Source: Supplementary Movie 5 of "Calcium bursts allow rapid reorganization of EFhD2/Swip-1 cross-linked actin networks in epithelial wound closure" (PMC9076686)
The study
The authors examine EFhD2/Swip-1, a protein with calcium-binding EF-hands, in fly macrophages, fly pupal epidermis and mouse melanoma cells, and test with purified proteins what it does to actin filaments with and without calcium.

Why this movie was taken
It is part of the cell-free tests of Drosophila Swip-1, here without calcium (label -Ca2+; buffer with 1 mM EGTA). Purified rabbit muscle actin monomers (0.75 µM, 10% labelled with the dye ATTO488) polymerize in coated flow chambers and are imaged by TIRF microscopy, which shows fluorescent material close to the glass. Bright lines are actin filaments; Swip-1 itself is not labelled. Three panels are separate reactions: actin alone (left, control), with 0.1 µM Swip-1 (middle) and with 1 µM Swip-1 (right). The buffer contains methylcellulose. The printed clock runs from 00:00 to 05:00 (min:sec), about 1 s per frame if evenly spaced. A scale bar is drawn, but its length is not given in the available text for this movie.

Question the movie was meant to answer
Without calcium, does Swip-1 affect how growing actin filaments are arranged relative to one another, and does its concentration matter?

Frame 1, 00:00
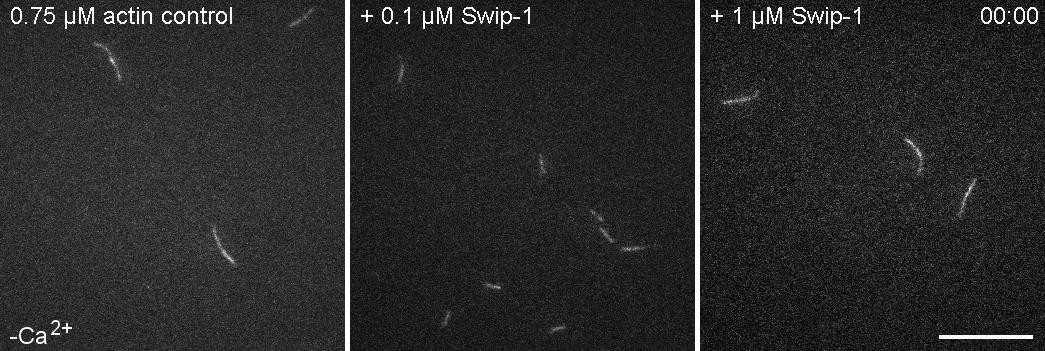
Purified actin has just begun to polymerize in all three reactions. Monomers must first form an unstable nucleus, the slow step; the filament then elongates, mainly at its fast-growing barbed end. At 0.75 µM, actin is well above the barbed-end critical concentration known from other work (about 0.1 µM) and only near that of the pointed end, so growth should be largely one-ended. Methylcellulose holds filaments near the glass while letting them slide and bend, so they can meet. It can also crowd filaments together by itself, which makes the actin-only reaction an essential control.

Swip-1 is invisible here and must be judged by how filaments behave. EFhD2 proteins are known to bind F-actin and to self-associate through a coiled coil, so a dimer could tie two filaments together. EGTA should leave the EF-hands largely calcium-free, and the two doses test about one Swip-1 per seven or eight actins against a slight excess of Swip-1.

At present the filaments are few, short and mostly well separated: three in the control, about eight shorter ones with 0.1 µM, three with 1 µM. None is clearly bundled, though two lie close together at 0.1 µM. With so few filaments, the different counts may reflect chance or start time rather than nucleation by Swip-1.

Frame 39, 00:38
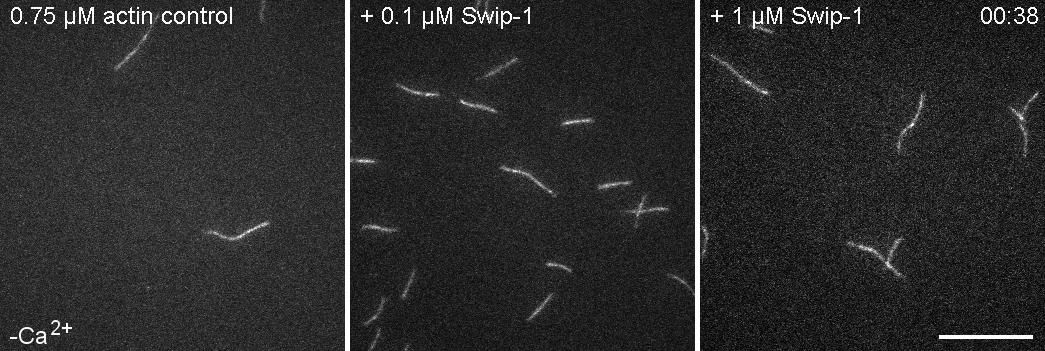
Filaments in all three reactions keep elongating, and those in the Swip-1 reactions now begin to make contacts. Filaments that stay in view lengthen by roughly 1.5-fold or more in the control and with 1 µM Swip-1, with no obvious difference, so calcium-free Swip-1 does not visibly block growth.

With 1 µM, a short filament joins the side of a longer one by 00:32, and the pair is still joined at 00:38 although it has turned and bent. This side arm is too long to have grown there in a few seconds, so it probably settled from solution and was captured; no branching factor is listed. A second such junction forms nearby. With 0.1 µM, filaments cross in a small cluster from about 00:13, but its shape changes and some contacts seem to come apart, perhaps because linkers are sparse.

Swip-1 crosslinking fits, but the few control filaments hardly meet, so crowding by methylcellulose remains possible. No parallel bundle is evident yet.

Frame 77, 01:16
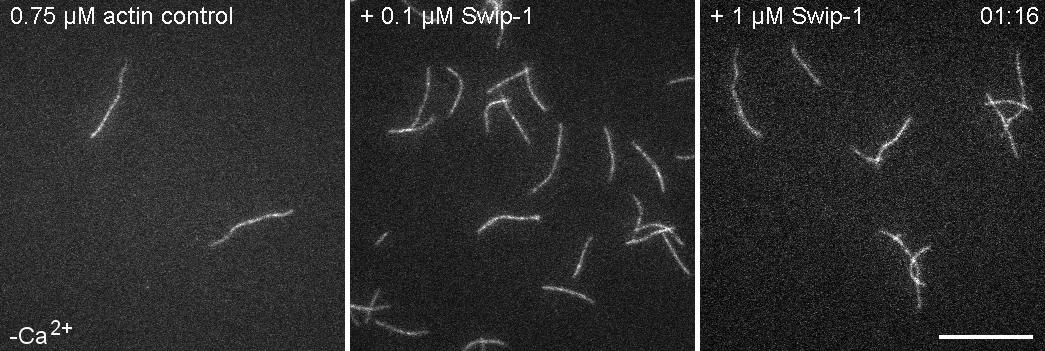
Filaments in the 1 µM reaction are becoming linked into small assemblies that hold together while they grow and turn. The lower pair stays joined throughout, and its filaments now cross and curve against each other. The cluster at the edge gains filaments and closes into a triangle by 01:03 that is still there at 01:16. A filament that looked single at 00:38 now has a sharp corner that opens and closes, so it is probably two filaments hinged near their ends. Calcium-free Swip-1 would thus act as a flexible crosslinker, setting no fixed angle.

With 0.1 µM, the older cluster also persists, though its arrangement keeps changing. New groups form, and one nearly parallel overlap at 01:10 has opened by 01:16, suggesting fewer or shorter-lived links. Many other filaments still drift freely.

Control filaments lengthen at a broadly similar pace but remain apart, and too few are present to test whether contacts would stick. Tight, lasting bundles are still not evident.

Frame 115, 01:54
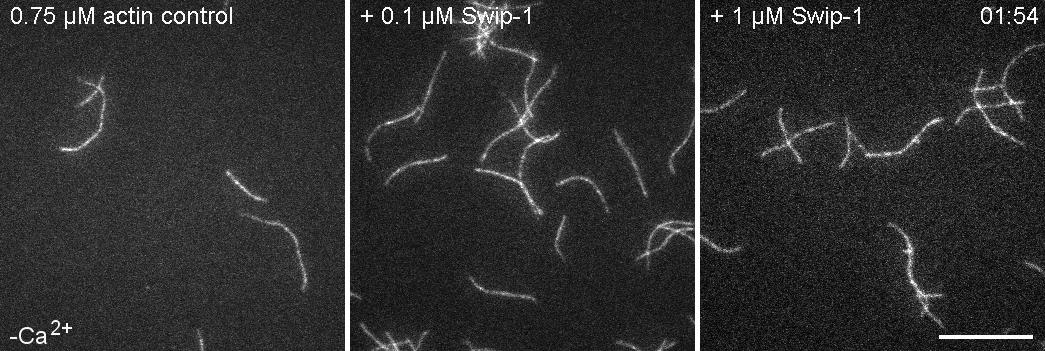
Swip-1 without calcium is now holding filaments in growing networks, and the control finally tests whether contacts last without it. Two control pairs meet. In the lower pair, the filaments cross by 01:35, part by 01:41, overlap again at 01:48 and are apart at 01:54. The upper pair separates, touches again on and off from about 01:37, and has then stayed in contact since about 01:46 while pivoting. Methylcellulose therefore brings filaments together and can keep a pair together for several seconds, but it does not reliably lock them, which favours crosslinking without proving it.

With 1 µM Swip-1, the edge assembly recruits filaments into an open mesh, and the hinged pair stays together and gains a partner by about 01:43. Its long arm reaches the edge mesh around 01:51, only intermittently, while two other filaments beside it cross and stay crossed. The lower assembly also persists, with filaments partly side by side, perhaps early bundling.

With 0.1 µM, filaments gather into a branched chain and a dense edge cluster. The chain splits at 01:35 and re-forms by 01:41, so its links are probably sparser or shorter-lived, although more filaments here also means more encounters.

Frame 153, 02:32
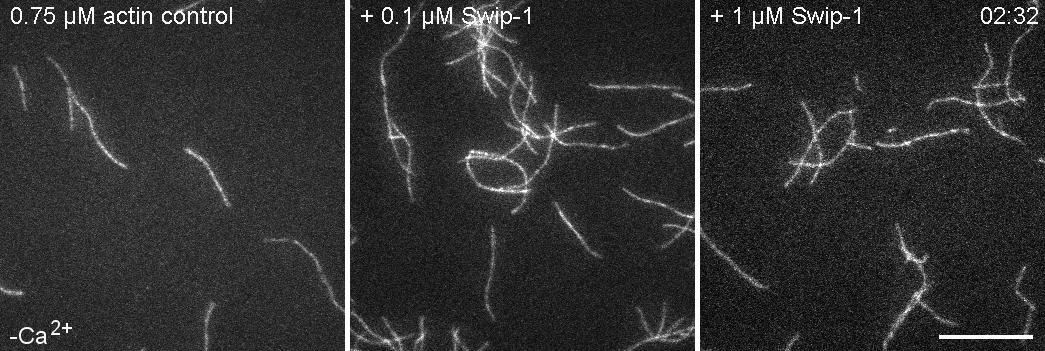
Calcium-free Swip-1 is now joining small assemblies into larger meshes, with filaments captured at several points and closing into loops. With 1 µM, the crossed filaments contact the hinged pair by about 02:00 and together enclose an open cell by 02:13 that is still there at 02:32. The edge mesh and lower assembly also hold while their filaments swing and lengthen. The links are not permanent, though: the long arm of the hinged pair comes loose by 02:30.

With 0.1 µM, the chain rearranges more, yet its free ends meet neighbours and close a loop by 02:32. Beside it, two filaments joined in a V fold together by 02:19 and lie nearly parallel at 02:26, then cross at more than one point. One link probably keeps them close enough for others to form, a possible route to bundling, though no tight bundle lasts yet.

Control filaments also grow. Their upper pair stays in contact until 02:05, about 20 s in all, then parts and meets repeatedly. Crowding alone can therefore hold a contact for some time, but this pair keeps coming apart and builds nothing further, whereas the 1 µM cell keeps several contacts at once.

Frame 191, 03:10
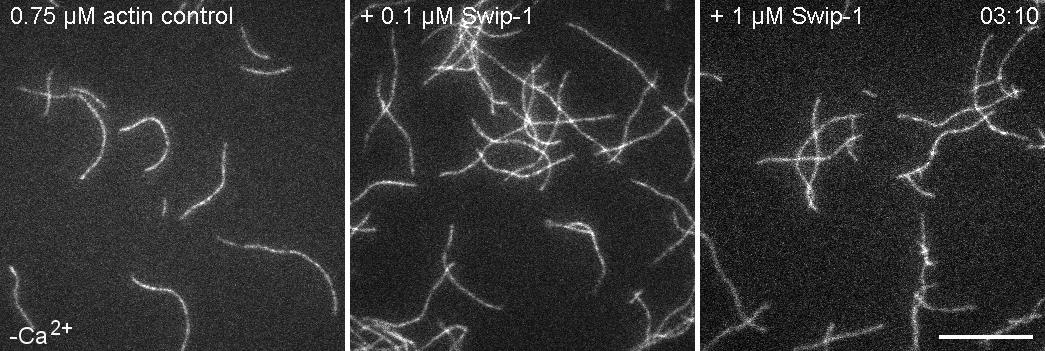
Calcium-free Swip-1 keeps its networks joined while filaments change partners and, at 1 µM, some lie partly along one another. The central closed cell endures there, changing shape as its filaments grow. The arm released from it touches the edge mesh by 02:38, hinges there, then swings in and lies partly along a mesh filament by 03:10. Its free end also holds a short filament. The kinked lower assembly straightens into an axis with short side arms. It averages only about one and a half times the brightness of a single filament and is no brighter than a minute earlier, so its filaments probably overlap in places and several crosslinks keep them there, without thickening into a bundle.

With 0.1 µM, the loop survives but opens and flattens, and the chain gains filaments and further ties to the dense cluster. The folded V pair reopens to a single crossing, so that zippering did not last. Elsewhere, two filaments meet by about 02:54, lie side by side at 03:04, then fan apart while still joined at one end.

Control filaments are now more numerous and longer. They cross and overlap, but the upper group keeps rearranging and most stay separate, so encounters alone build no lasting mesh.

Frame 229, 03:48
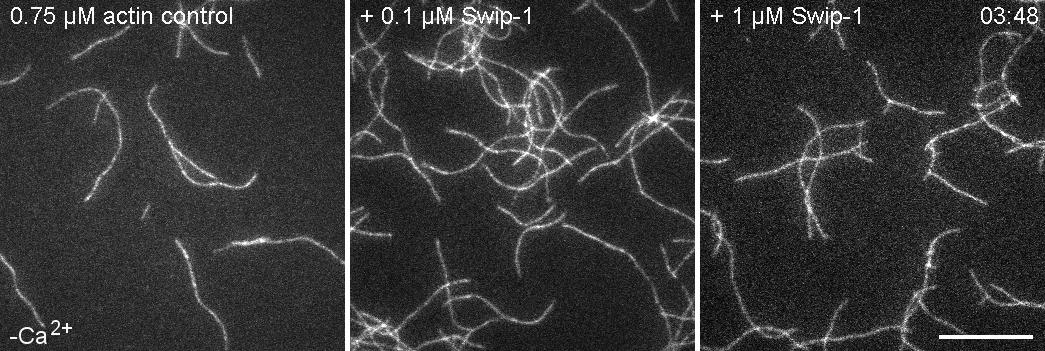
Swip-1 without calcium is now linking assemblies across longer distances, and persistence of contacts separates it from the control better than alignment does. With 1 µM, the left and lower assemblies connect along the bottom of the field by 03:35 and stay joined through 03:48, while the lower axis tilts with its side arms attached. The central closed cell also endures. The edge mesh is less stable. The arm it captured earlier parts along its length at 03:37, and the free piece, still carrying its short side filament, stays close and is joined again by about 03:43. A second arm then comes away by 03:44 with a short filament still attached. Some links thus outlast others, and a broken connection can re-form.

With 0.1 µM, a growing filament adds a long bridge between the central mesh and its neighbour by about 03:29, though it appears open at 03:48. That neighbour meanwhile draws several filaments into one bright focus, probably through multiple crosslinks.

Longer control filaments now overlap too. One pair touches end to end at 03:35, separates by 03:42, then partly aligns at 03:48. Crowding can thus mimic bundling in a single frame, which makes side-by-side alignment alone weak evidence for Swip-1.

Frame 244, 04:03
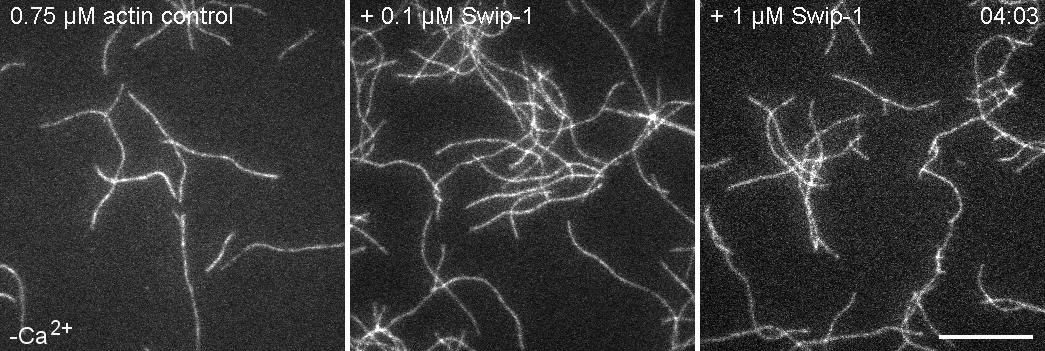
Calcium-free Swip-1 is now tying separate assemblies into larger networks. With 1 µM, a free arm of the edge mesh swings down, meets the tip of the lower axis by about 04:00 and is still joined at 04:03, so linked filaments span much of the field. The central assembly captures another filament from about 03:56, and by 04:03 its filaments converge on a bright crossing, probably held by several linkers. The arm lost earlier stays detached but keeps its short side filament.

With 0.1 µM, a small group joins the underside of the central mesh by about 03:53. The bridge to the neighbouring focus is restored by about 03:51, and several strands briefly draw together before fanning out, still gathered at one end. Sparse linkers can evidently connect filaments without fixing their spacing.

Longer control filaments now form a connected figure too, and some stay in contact for about 10 s while sliding and pivoting. As filaments lengthen, crowding alone makes them meet at several places, so connectivity in one frame is weak evidence for crosslinking.

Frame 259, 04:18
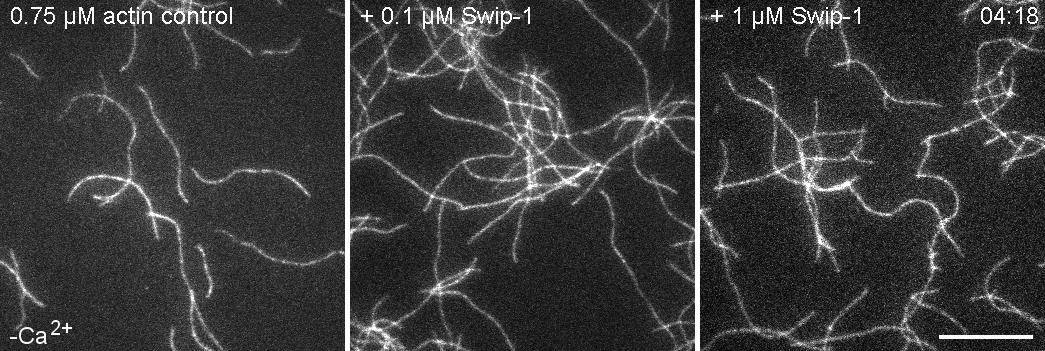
Swip-1 without calcium now connects the two main 1 µM assemblies while the control's connected figure partly comes apart. With 1 µM, the central assembly swings out an arm from its bright crossing between 04:06 and 04:10. It reaches the bent axis by 04:13 and stays joined, bowing into an S, through 04:18. The arm emerges too fast for growth alone, so an existing filament probably unfolded. The opposite arm also holds an edge filament from about 04:08.

With 0.1 µM, the lower strands of the central mesh repeatedly converge and fan out, then lie tightly side by side at 04:18, one tip touching the neighbouring chain. Below, a V pair folds nearly shut by 04:13 but remains forked, consistent with sparse, exchanging links.

In the control, the right-hand filament leaves by 04:13, yet a central crossing lasts the whole 15 s while pivoting and a new overlap forms below it. Crowding thus sustains some contacts; the contrast is in how many are kept.

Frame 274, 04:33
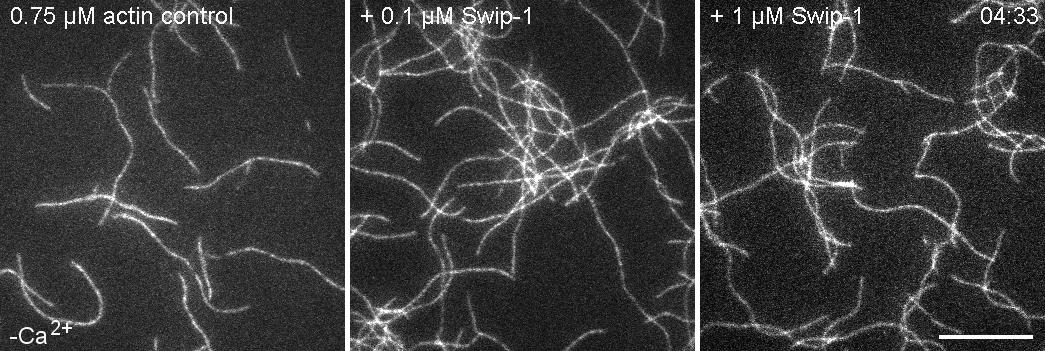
Swip-1 without calcium keeps its nodes joined while the filaments between them swing. At 1 µM, the arm linking the central assembly to the bent axis unfolds from its S, and the two assemblies still appear joined near its far end. By 04:33 the arm's tip also touches the group beside it. At the central assembly's base, a short bright segment stays thick for all 15 s, probably several filaments held side by side by multiple linkers, the best candidate here for a small lasting bundle.

With 0.1 µM, the strands that lay tightly together at 04:18 fan out again, but the mesh keeps its tie to the neighbouring focus. Below, one of its filaments meets the tip of a lower filament by about 04:28, and the corner remains at 04:33.

In the control, two filaments align at 04:20, fork, cross, and are apart by 04:33, and another contact opens by 04:28. The central crossing, however, has persisted, so crowding alone can sustain a pivoting contact. Side-by-side alignment there still does not hold.

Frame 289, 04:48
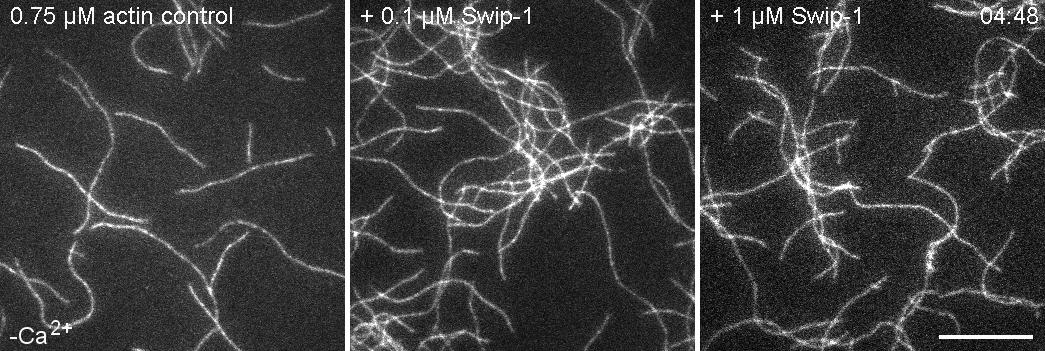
Calcium-free Swip-1 may be linking yet another group into the 1 µM network, where filaments also draw closer together. Near 04:45 an arm of the upper group comes up to the top of the central assembly and appears to touch it briefly, while the assembly's own upper strands gather into a narrower axis above the bright crossing. The arm to the bent axis stays joined. The short thick segment at the assembly's base forks slightly at one edge by 04:48 but stays about three times as bright as a single filament. A few filaments therefore remain side by side there, and it is still the best candidate for a small lasting bundle.

With 0.1 µM, the corner with the lower filament is lost within a few seconds, while the mesh keeps its tie to the neighbouring focus. Its lower strands sweep sideways into a loose, roughly parallel band that meets the neighbouring chain.

In the control, the central crossing still pivots without parting, a second junction lasts from about 04:36, and another filament meets the crossing's lower tip by 04:48. A brief corner opens again by 04:46. As filaments lengthen, crowding and overlap alone yield increasingly durable contacts, so a single lasting crossing does not identify Swip-1.

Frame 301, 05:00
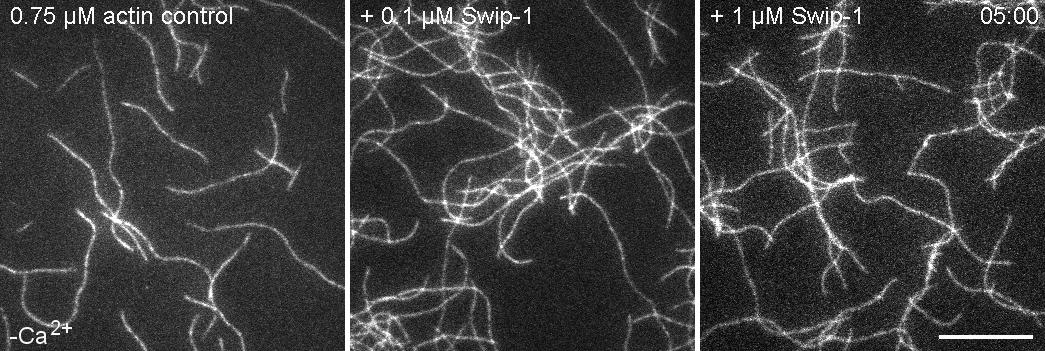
Swip-1 without calcium ends the movie holding filaments in branched, space-spanning networks. With 1 µM, the main nodes and the arm joining the central assembly to the bent axis keep their arrangement through 05:00 while side filaments swing, as expected if many links restrain each filament. The upper group meets the central assembly again at 04:54 and appears connected to it from 04:57 to 05:00, and the short thick segment at the assembly's base stays bright. With 0.1 µM, several long strands still bridge the mesh and neighbouring focus as a loose, roughly parallel band.

The control again limits the conclusion. A third filament joins its crossing by 04:50, all three gather side by side around 04:56 to 04:58, then splay while still touching. Actin alone can therefore form a small multi-filament node.

What separates the reactions is how well connections are kept. In stretches of the movie with similar total filament length, about half of the junctions tracked with either dose of Swip-1 last 20 s, against about a tenth in the control. Calcium-free Swip-1 therefore probably crosslinks filaments, flexibly. The 1 µM field holds its overall pattern best, but one field per dose cannot show that concentration is the reason.

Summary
Purified actin elongates throughout, probably mostly from barbed ends, while methylcellulose keeps filaments near the glass and lets them collide. At 00:00 all three reactions hold short, mostly separate filaments. Human EFhD2 dimerizes through a coiled coil and binds F-actin without calcium (PMC5156911), so calcium-free Swip-1 could bridge neighbours; it is unlabelled, so this is inferred.

With 1 µM Swip-1, side contacts appear by 00:32, small assemblies persist from about 01:16, and a closed cell forms by 02:13. Assemblies join by 03:35, an arm of the edge mesh parts at 03:37 and is joined again by 03:43, and the central assembly connects to the bent axis from about 04:13 to 05:00. With 0.1 µM, a branched chain splits and re-forms between 01:35 and 01:41, then grows into a dense, rearranging mesh. Links hinge and exchange partners rather than fixing an angle.

One control pair parts within seconds at 01:35–01:54 and another holds for about 20 s, to 02:05. Longer control filaments later keep a crossing for tens of seconds, and three gather around 04:56. Filaments keep lengthening in every reaction, so Swip-1 does not visibly block growth.

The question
Largely answered for arrangement. Calcium-free Swip-1 probably crosslinks growing filaments into flexible, lasting networks. In stretches with similar total filament length, the largest connected group in a single frame is no bigger with Swip-1 (about 40% of the filament length in all three), but connections are kept much longer: about half of tracked junctions last 20 s with either dose, against about a tenth in the control. Retention, not connectivity at one moment, is the evidence. Methylcellulose can bundle actin by itself at 0.2% or more (PMC2443286), and control filaments do align briefly. The best candidate for a bundle is one short segment at 1 µM, about three filaments bright, from about 04:13 to 05:00. Extensive bundling is not seen, in line with human EFhD2, which bundles less without calcium in other assays (PMC5156911).

Dose is partly resolved. Even 0.1 µM retains junctions about as well as 1 µM at matched filament length, but the 1 µM field holds its overall pattern better (image correlation over 10 s about 0.50, against 0.36 at 0.1 µM and 0.25 in the control). One field per condition cannot exclude chance, and calcium dependence is not tested here.

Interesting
First, the 0.1 µM field starts with more but shorter filaments (about eight against three), and both Swip-1 fields end with two to nearly three times the control's total filament length, although 1 µM and control began alike. Swip-1 networks might retain filaments near the glass, or Swip-1 might aid nucleation, but start time or chance could explain it. Confidence is low. Replicate dose series with synchronized starts, plus pyrene-actin assays, would test this.

Second, sharp corners persist in the 1 µM edge assembly at 03:48–05:00, and a similar joint opens and closes near 01:16, where one arm is about one and a half times as bright as the other. They could be filaments linked near their ends by a flexible crosslinker. Confidence is moderate for hinging and low for any preference for ends. Two-colour actin with labelled Swip-1, and a mutant unable to dimerize, would test both.

Third, control contacts last longer as filaments lengthen, so crowding and filament length may cooperate with Swip-1 to build networks. Confidence is moderate. Contact lifetimes could be compared while varying methylcellulose, and in confinement without it.

